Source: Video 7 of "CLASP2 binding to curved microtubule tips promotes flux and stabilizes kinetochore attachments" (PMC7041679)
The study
CLASP2 is a microtubule plus-end-tracking protein that also localizes to kinetochores. The authors deplete endogenous CLASP1 and CLASP2 by RNAi in human U2OS cells, express RNAi-resistant mRFP-CLASP2γ versions with different domains mutated or removed, and test how each supports mitosis.

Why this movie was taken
It belongs to a live-imaging series with one movie per construct. Here, after CLASP1 and CLASP2 RNAi, the cells express the ΔC version, which lacks the C-terminal domain (residues 1017–1294) that earlier work linked to kinetochore targeting. Left panel, merge: H2B-GFP (chromosomes) green, mRFP-CLASP2γ ΔC red, microtubules magenta (20 nM SiR-tubulin). Right panel: H2B-GFP alone in white. The line also carries photoactivatable GFP–α-tubulin, which has no assigned colour here. Spinning-disk confocal, 60× objective, 37°C; 11 planes 1 µm apart were collected every 2 min. The printed clock is hours:minutes and runs from 00:00 to 01:10. No scale bar is visible in the frames supplied.

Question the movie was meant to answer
How do the chromosomes and the spindle behave over time in a cell relying on CLASP2 without its C-terminal domain?

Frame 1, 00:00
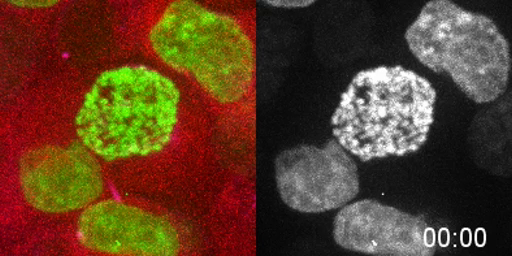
The central U2OS cell is in prophase: its chromatin has condensed into a coarse mesh of H2B-GFP threads, while the smoother, dimmer nuclei around it are in interphase. Its chromosomes still fill a sharply bounded, rounded outline, so the nuclear envelope is probably intact or only just failing. The few dark gaps may be nucleolar remnants.

Normally, once the envelope breaks down, microtubules from two separated centrosomes capture kinetochores, and chromosomes biorient and congress to the metaphase plate. The checkpoint delays anaphase until kinetochores are attached. From other work, CLASPs promote tubulin addition at microtubule plus ends, including those embedded in kinetochores; this feeds poleward flux and helps maintain spindle length, and CLASP loss can give short or monopolar spindles and misaligned chromosomes.

Here the cell must rely on CLASP2γ ΔC, assuming the RNAi was effective. The experiment asks whether CLASP2 can support mitosis without the domain linked to kinetochore targeting.

The mRFP signal is diffuse in the cytoplasm, with no obvious kinetochore or spindle enrichment, which is uninformative before attachment. SiR-tubulin shows no spindle yet; a faint focus against the nucleus's lower flank could be a centrosome, but I cannot confirm two separated poles.

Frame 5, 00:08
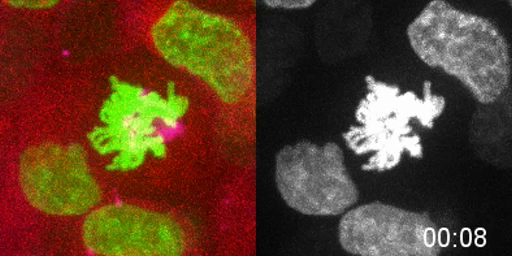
The cell has entered prometaphase: its nuclear envelope broke down between 00:00 and 00:02, when separate chromosomes began to poke beyond the smooth nuclear outline and SiR-tubulin first appeared among them. Most of the gathering followed by 00:04, and the chromosomes then mainly rearranged within a compact cluster with arms splayed outward. Microtubules pulling on kinetochores while polar ejection forces push on the arms would produce this shape, although loss of the envelope and further condensation also contribute.

The faint SiR-tubulin focus on the nucleus's flank has grown into a strong microtubule mass, very probably a spindle pole, and chromosomes bend around it, leaving a notch. It is one of three foci. A second lies within the chromosome mass opposite it and a third at another edge of the cluster; at 00:04 all three are similarly bright, and by 00:08 microtubules link them. The second is probably the other centrosome. The third could be an extra or split pole, or microtubules gathered by the chromosomes themselves. In other cancer cells multipolar prometaphase spindles are common and usually become bipolar before anaphase (PMC2719800). CLASP2γ ΔC remains largely diffuse, with no clear kinetochore enrichment.

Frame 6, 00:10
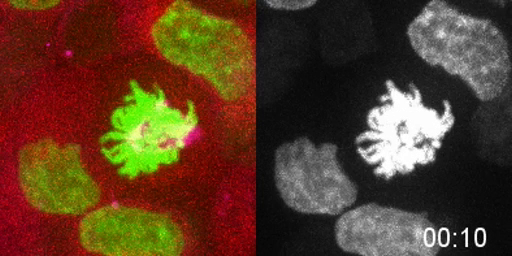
The chromosomes are reorganising around a spindle that is becoming bipolar. Their arms now radiate outward more evenly as a rosette, most clearly as paired loops on the side away from the strong pole, while small clearings have opened inside the cluster. SiR-tubulin now forms one spindle-shaped array through the chromosome mass, from the strong pole to a broad second focus on the far side, and the two ends lie farther apart than at 00:08. Microtubules therefore run through the rosette, probably drawing centromeres inward while polar ejection forces push arms out. Centromeres are unlabelled, so their position is inferred from the looped arms.

The third SiR-tubulin focus persists at the cluster's edge, now to one side of the main axis, so the spindle is not yet cleanly bipolar.

The notch beside the strong pole has largely closed. Chromosomes now crowd against that pole, leaving its brightest part at the cluster's edge, and pole and chromosomes have shifted together in the same direction. This could reflect spindle rotation or movement within the rounding cell. CLASP2γ ΔC still shows no clear kinetochore enrichment.

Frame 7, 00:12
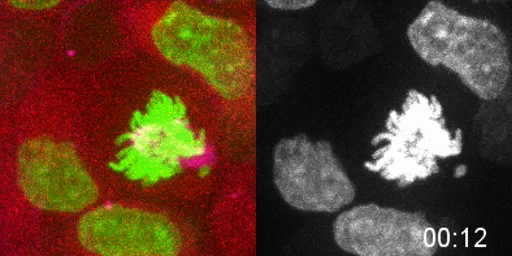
The cell is still in prometaphase, and its spindle and chromosomes are moving together, without a plate yet. Relative to the neighbouring nuclei, the strong pole has moved farther than the chromosome mass and now projects more clearly beyond it. The spindle axis has turned by roughly 25° since 00:10, and its projected length has grown by about a sixth, through pole separation, a flatter posture, or both.

SiR-tubulin runs without a break from the strong pole to the second pole, which overlaps the chromosomes on the far side of the cluster, so the spindle is essentially bipolar. The third focus has moved along the spindle's flank toward the strong pole, as expected if extra microtubule foci are being gathered into two poles. The rosette is less regular: its central clearings have narrowed and the arms still splay outward.

A small, rounded H2B-GFP body now lies just outside the strong pole. Its dimness and smooth outline suggest a micronucleus or chromatin fragment previously hidden by the chromosomes, although a single chromosome left behind the pole is possible. Its path was not seen, so it is not evidence that a chromosome was expelled. CLASP2γ ΔC remains diffuse.

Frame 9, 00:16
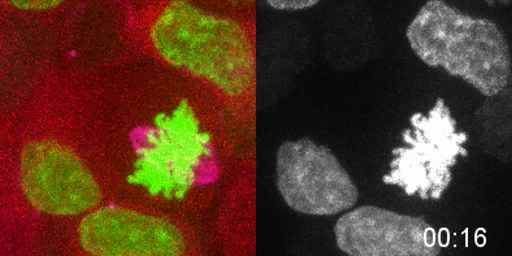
The cell's bipolar spindle is now fully exposed: SiR-tubulin marks two poles projecting on opposite sides of the chromosomes. The second pole lay over the far edge of the cluster at 00:14 and projected beyond it by 00:16. Meanwhile the spindle axis swung back and forth, its projected length rose about a tenth, and the hollow rosette became a broad, ragged band across the pole-to-pole axis. Chromosomes gathering toward the equator would uncover the poles, and further pole separation or a tilted spindle swinging toward the imaging plane would add to this. Arms still splay toward the poles, so this is not yet a tight metaphase plate. The third SiR-tubulin focus slid into the half-spindle of the first pole by 00:14 and is no longer distinct, so it has probably merged there.

The small H2B-GFP body became elongated and two-lobed within the tubulin near the first pole, then was no longer separate. It was more likely a chromosome near the pole than the micronucleus I favoured; it has probably joined the band, but overlap could hide it.

Thus bipolarity is possible with CLASP2γ ΔC, assuming effective depletion. Its signal remains diffuse, and correct attachment is untested.

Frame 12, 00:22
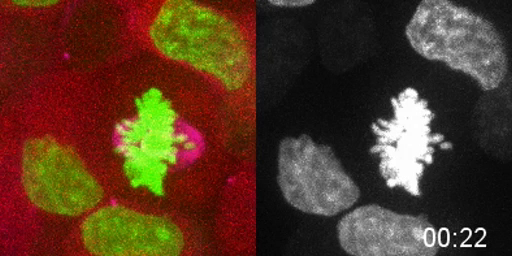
The cell is in late prometaphase, its chromosomes gathering toward a metaphase plate but not all aligned. The ragged band has stayed long across the pole-to-pole axis, as expected when bi-oriented kinetochore pairs settle near the equator, and its denser core is clearer, though rotation toward an edge-on view could contribute. Band and poles also turned together through 00:20, so the spindle is rotating as a unit.

Many arms still point poleward, mainly through the middle of the spindle, so the band's full width has hardly changed. By 00:20 a short H2B-GFP body stood just off the band, and by 00:22 it lay farther into the tubulin, toward the pole with more exposed signal. It is probably a chromosome pulled poleward by a mono-oriented or unstable attachment, but an arm tip connected out of sight is possible.

The poles have not separated further: their projected distance is about nine-tenths of the band's length and slightly less than at 00:16. Nothing here marks the spindle as unusually short. CLASP2γ ΔC still shows no clear kinetochore enrichment.

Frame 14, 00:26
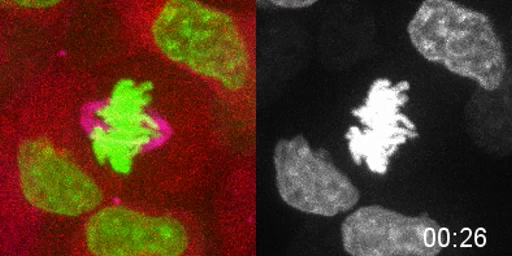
The cell remains in late prometaphase: its spindle is moving and turning as a unit, but the chromosomes have not tightened into a plate. Poles and chromosomes shifted together toward the side opposite the pole with the stray chromosome, faster after 00:24. The neighbouring nuclei barely moved, and the edge of the mitotic cell, faintly outlined by diffuse mRFP, moved much less than the spindle, so the spindle is mainly travelling within the cell. Astral microtubules pulling on the cortex could do this, although the movie shows no such pulling. Both poles are now clearly exposed, mainly because chromosome arms have parted in front of them, as pole separation has hardly changed.

The stray H2B-GFP body stayed near its pole at 00:24 but is not separate at 00:26. It may have congressed, or it may be hidden among the arms that now converge toward that pole. Those arms, and a deep cleft facing the other pole, suggest chromosomes still being pulled unevenly by immature attachments. About 24 minutes after envelope breakdown, this alone does not establish a delay. CLASP2γ ΔC remains diffuse.

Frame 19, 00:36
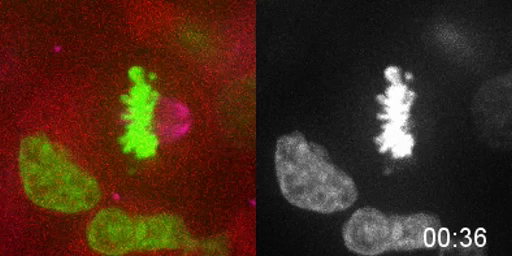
The chromosomes now look close to a metaphase plate, but this may overstate how quickly they aligned. From 00:28 to 00:32 they spread into a broad rosette with openings facing one pole, while SiR-tubulin at the opposite pole became largely hidden and the spindle's projected length fell by about a quarter from its 00:26 value. The spindle had therefore probably tilted out of the imaging plane.

By 00:34 the chromosomes formed a narrow band, but a neighbouring nucleus had faded from 00:32 onward, so a focus shift may be showing a different slice through a still-tilted spindle. Continuing congression and rotation toward edge-on could both contribute.

Several H2B-GFP bodies lay off the band at 00:34, one deep in the exposed half-spindle. By 00:36 that one is no longer separate, having either congressed or left the plane; a small body remains beside one end of the plate. Full alignment is thus unproven, and no sister separation is visible. CLASP2γ ΔC remains diffuse, without clear kinetochore enrichment.

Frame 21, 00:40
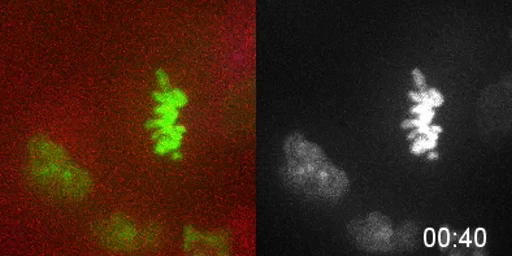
The chromosomes remain in a plate-like band without anaphase, about 38 minutes after envelope breakdown, so the checkpoint is probably still unsatisfied, although a recently aligned plate could look the same.

At 00:38 the band kept its length while arms projected toward both poles and a thin chromatin tail trailed from one end. By 00:40 it looks thinner and individual arms stand out, with a rod-like chromosome or arm extending from one end and a small H2B-GFP body beside the other. Peripheral chromosomes may therefore still be settling, but no sister separation is visible.

SiR-tubulin disappears from the spindle at 00:40, but the neighbouring nuclei fade together and the small SiR-tubulin spots outside the cell vanish, so focus loss is far likelier than spindle collapse. The band has also shifted toward the formerly exposed pole, mostly after 00:38; spindle movement or a different slice through a tilted plate could explain this. The thinner band is thus not proof of tighter alignment, and CLASP2γ ΔC localization cannot be judged here.

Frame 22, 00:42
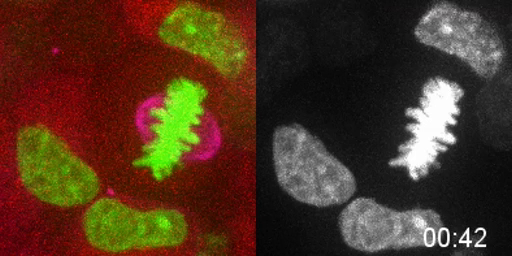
The cell is in metaphase or very close to it: a bipolar spindle holds its chromosomes in a continuous plate, with no sister separation about 40 minutes after envelope breakdown. SiR-tubulin is back on both sides of the plate and the neighbouring nuclei are sharp again, which confirms that the spindle's disappearance at 00:40 was focus loss. The rod and small body at the plate's ends are no longer separate, so they were probably partial views of peripheral chromosomes, weakening my suggestion that these were still settling.

Many arms project poleward from both faces, consistent with centromeres held near the equator while the arms trail freely. No chromosome is clearly stranded at a pole, though overlap could hide one. The tubulin caps hug the plate, and pole-to-pole distance is a little under nine-tenths of the plate's length. Metaphase cells in companion movies of the study, one mock-treated and one rescued with wild-type CLASP2γ, show ratios near 0.8, so this spindle is not visibly short. CLASP2γ ΔC shows no clear kinetochore enrichment.

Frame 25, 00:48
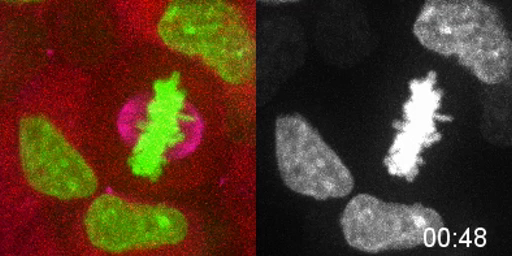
The cell is holding metaphase: its chromosomes have settled into a more compact plate, still without sister separation about 46 minutes after envelope breakdown. Fewer arms project from its faces by 00:48, as expected when bi-oriented chromosomes are balanced near the equator and their arms are drawn in, although a small change in tilt could also hide arms. One thin arm still reaches into a half-spindle, but it is joined to the plate, so it is not evidence of an unaligned chromosome.

The plate rocked at 00:44 and largely swung back by 00:46. Plate and both poles then shifted together along the spindle axis, mostly after 00:46, while the neighbouring nuclei and the mRFP-outlined edge of the mitotic cell barely moved. The spindle is therefore being moved inside the cell, probably by uneven astral pulling at the cortex. The poles got no farther apart, so this is repositioning and not elongation.

The checkpoint may still be active despite good alignment, or anaphase may simply be pending. CLASP2γ ΔC remains diffuse.

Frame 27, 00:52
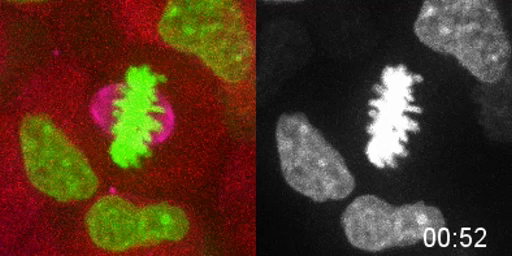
The cell stays in metaphase, about 50 minutes after envelope breakdown: its plate is continuous and no sister separation is visible. The spindle is still being repositioned. The plate and both poles drift together along the spindle axis, faster after 00:50, while the plate turns a little and the neighbouring nuclei stay almost still. Uneven astral pulling at the cortex remains the likeliest cause, and the unchanged pole separation argues against the start of spindle elongation.

More chromosome arms project poleward from both faces by 00:52, and the plate looks broader. The compaction I described at 00:48 was therefore at least partly a matter of viewing angle, or was temporary. The arms remain joined to the plate, so they fit polar trailing of arms from aligned centromeres better than lost alignment, though weak attachments or a tilted plate could add to the raggedness.

CLASP2γ ΔC remains diffuse. It evidently permits a sustained plate here, but whether anaphase is delayed cannot be judged without controls.

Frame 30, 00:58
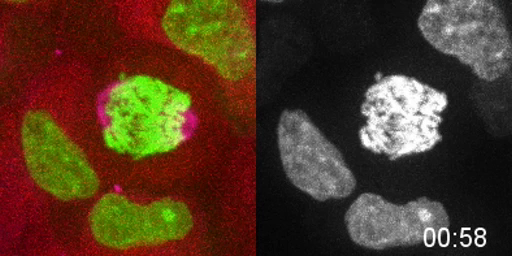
The cell has very probably just entered anaphase, between 00:56 and 00:58, roughly 55 minutes after envelope breakdown. Until 00:56 its plate only broadened somewhat as the projecting arms became less distinct. Then, within two minutes, the chromatin spread abruptly along the spindle axis, shortened across it and broke up into strands. This fits checkpoint satisfaction, with APC/C activation allowing separase to cut cohesin and kinetochore fibres to pull sister chromatids apart.

The chromatin's two pole-facing edges are indented beside the SiR-tubulin caps, as expected if two sets are moving poleward. There is no clear gap between them, probably because long arms still trail across the midzone and overlap. Tilting toward a face-on view could also broaden the plate, but it should bring the poles closer in projection, whereas they are about a sixth farther apart than at 00:56. Spindle elongation has therefore probably begun with the first sister movement.

A small H2B-GFP body at the edge could be an arm tip or a misplaced chromatid. CLASP2γ ΔC remains diffuse. Segregation fidelity cannot yet be judged.

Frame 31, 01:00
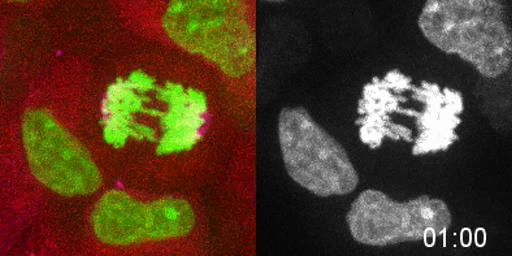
The cell is in anaphase: its sister chromatids now form two opposed sets, with dark gaps opening between them within two minutes. This confirms the onset I inferred at 00:58. Each set has closed on its pole until chromatin largely overlaps the SiR-tubulin caps, as expected in anaphase A, when kinetochore fibres shorten. The set that travels farther carries its pole outward with it, while the other set's outer edge barely moves. The poles are now about a quarter farther apart than at 00:56, so the spindle is elongating as well (anaphase B), with some drift of the whole spindle.

Several arms still extend into the midzone. Most end bluntly, fitting long arms trailing behind their centromeres, but a thin central strand appears to join the sets. It could be overlapping arms not yet resolved, a lagging chromatid from a merotelic attachment, or a true bridge; whether it persists will help distinguish these.

The small edge body is no longer separate, favouring an arm tip. CLASP2γ ΔC remains diffuse, without clear midzone enrichment.

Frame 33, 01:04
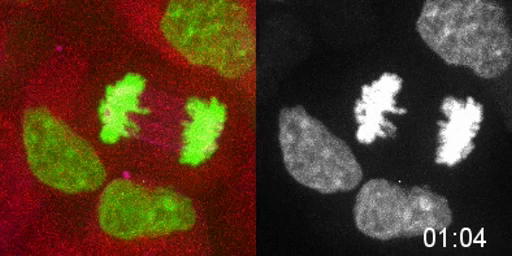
The cell is in late anaphase, and its spindle keeps elongating. The sister sets have pulled fully apart, fastest before 01:02. One set holds its position while the other travels beyond where its pole lay at 01:00. That pole must therefore have moved outward too, strengthening the case for anaphase B over whole-spindle drift.

Between the sets, SiR-tubulin reveals parallel microtubule bundles along the spindle axis from 01:02, clearer by 01:04. This is the forming central spindle; in other cells, PRC1 and kinesins crosslink and slide such microtubules. The polar caps have dimmed but persist under the chromatin: they no longer project because the chromatids have reached the poles, as expected when anaphase A is nearly complete.

The suspected central bridge separated from the opposite set by 01:02 and now ends bluntly, so it was most likely a trailing arm. A second, fainter arm also stays joined to its set. No lagging chromatid or bridge is visible, though correct ploidy is unproven. CLASP2γ ΔC shows no clear midzone enrichment.

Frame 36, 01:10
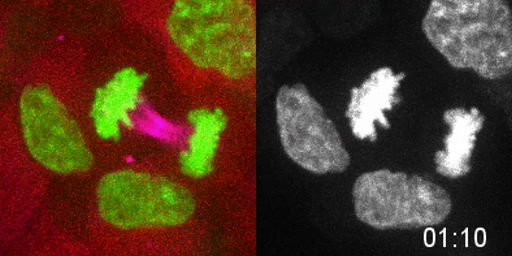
The cell is moving from late anaphase towards telophase: it is furrowing, and its central spindle is being gathered into one compact bundle. The diffuse mRFP outlines the cell against a brighter neighbour, and this edge is drawn in beside the midzone by 01:06, with the neighbour filling the indentation; the opposite edge is less clear. The broad, faint SiR-tubulin array persists through 01:06, then shrinks to well under half its width and becomes much brighter by 01:08. By 01:10 it is brightest near the middle. An ingressing actomyosin furrow would pack the microtubules this way, with crosslinking probably helping, though actomyosin is unlabelled.

The sister sets separate a little further, mainly before 01:06, then nearly stop, so anaphase B is probably ending. The blunt arm is drawn into its set by 01:08, supporting a trailing arm over a bridge. Chromatin remains condensed, with no visible laggard.

Thus this cell achieved bipolarity, a plate and apparently clean segregation with CLASP2γ ΔC, which shows no clear midzone enrichment. About 55 minutes to anaphase is long beside the single mock-treated (about 16) and wild-type-rescued (about 28) cells of the study, but one cell each cannot establish a delay. Cytokinesis is unfinished when the movie ends.

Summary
In mitosis, spindle microtubules capture kinetochores, the checkpoint holds anaphase until they are attached, and cohesin cleavage then lets sister chromatids separate. CLASPs support this by promoting tubulin addition at microtubule plus ends. This cell began in prophase, and its nuclear envelope broke down between 00:00 and 00:02. Its microtubules first gathered at three foci (00:02–00:08); an essentially bipolar array ran through the chromosomes by 00:10–00:12, the third focus merged into one half-spindle, and both poles were exposed by 00:16. The chromosomes went through rosettes and ragged bands while the spindle turned and tilted, with a few apparently off the band until about 00:40. A continuous plate, close to metaphase, was established by 00:42. The apparent spindle loss at 00:40 was defocus. Anaphase very probably began between 00:56 and 00:58, about 55 minutes after envelope breakdown, and the spindle began elongating at the same time. Sister sets were distinct at 01:00 and fully apart by 01:02. The cell edge indented beside the midzone by 01:06, and central-spindle microtubules condensed into one bundle by 01:08–01:10, though cytokinesis was unfinished when the movie ended.

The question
The movie answers partly. It shows clearly how this cell behaved: a spindle that passed from three foci to two poles (00:04–00:16), mobile and untidy prometaphase chromosomes (00:22–00:36), a plate held in metaphase (00:42–00:56), and segregation without a visible laggard or persistent bridge (00:58–01:10). So the C-terminal domain was not strictly required for these steps, provided depletion was effective. CLASP2γ ΔC showed no clear kinetochore enrichment, but neither does wild-type CLASP2γ in its companion movie, so these displays cannot test lost targeting. In companion movies, envelope breakdown to anaphase took about 16 minutes in a mock-treated cell, 28 with wild-type rescue and 62 after depletion alone. This cell is closest to the depleted one, which hints at incomplete rescue of timing, but each is a single cell. Its pole-to-pole distance in metaphase, about 0.8 of the plate's length, matches the mock and wild-type cells, so it gives no sign of a short spindle. Attachment errors cannot be judged. Populations of cells measured in three dimensions are needed.

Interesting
1. Microtubules gathered at three foci (00:04–00:10) before resolving to two poles, whereas the mock, wild-type-rescue and depleted cells each showed two. An extra or fragmented pole, or chromosome-nucleated microtubules, could explain this. Poles that coalesce can leave merotelic attachments in other cancer cells (PMC2719800), yet no laggard was seen here. I am confident of the foci, but not their identity or any link to ΔC. Test: centrin and γ-tubulin markers across many cells per construct.

2. The spindle repeatedly rotated, tilted and shifted, while the neighbouring nuclei and, in the fastest shifts (00:24–00:26, 00:50–00:52), the mRFP-outlined cell edge moved far less. Astral forces may be unbalanced, perhaps through altered plus-end dynamics at the cortex. I am confident that the spindle moves within the cell but not of the cause. Test: track centrosomes and a membrane marker, then perturb dynein–NuMA or astral microtubules.

3. Anaphase looked asymmetric: one sister set travelled farther (01:00–01:04) while the other stayed in place. Unequal cortical pulling or spindle drift could explain this. The sets' relative sizes are not evidence of unequal chromosome content: the travelling set looks larger at 01:00, equal at 01:06 and smaller at 01:10, so viewing angle or focus dominates. Confidence in the cause is low. Test: integrated H2B-GFP through full stacks, with centrosome tracking.

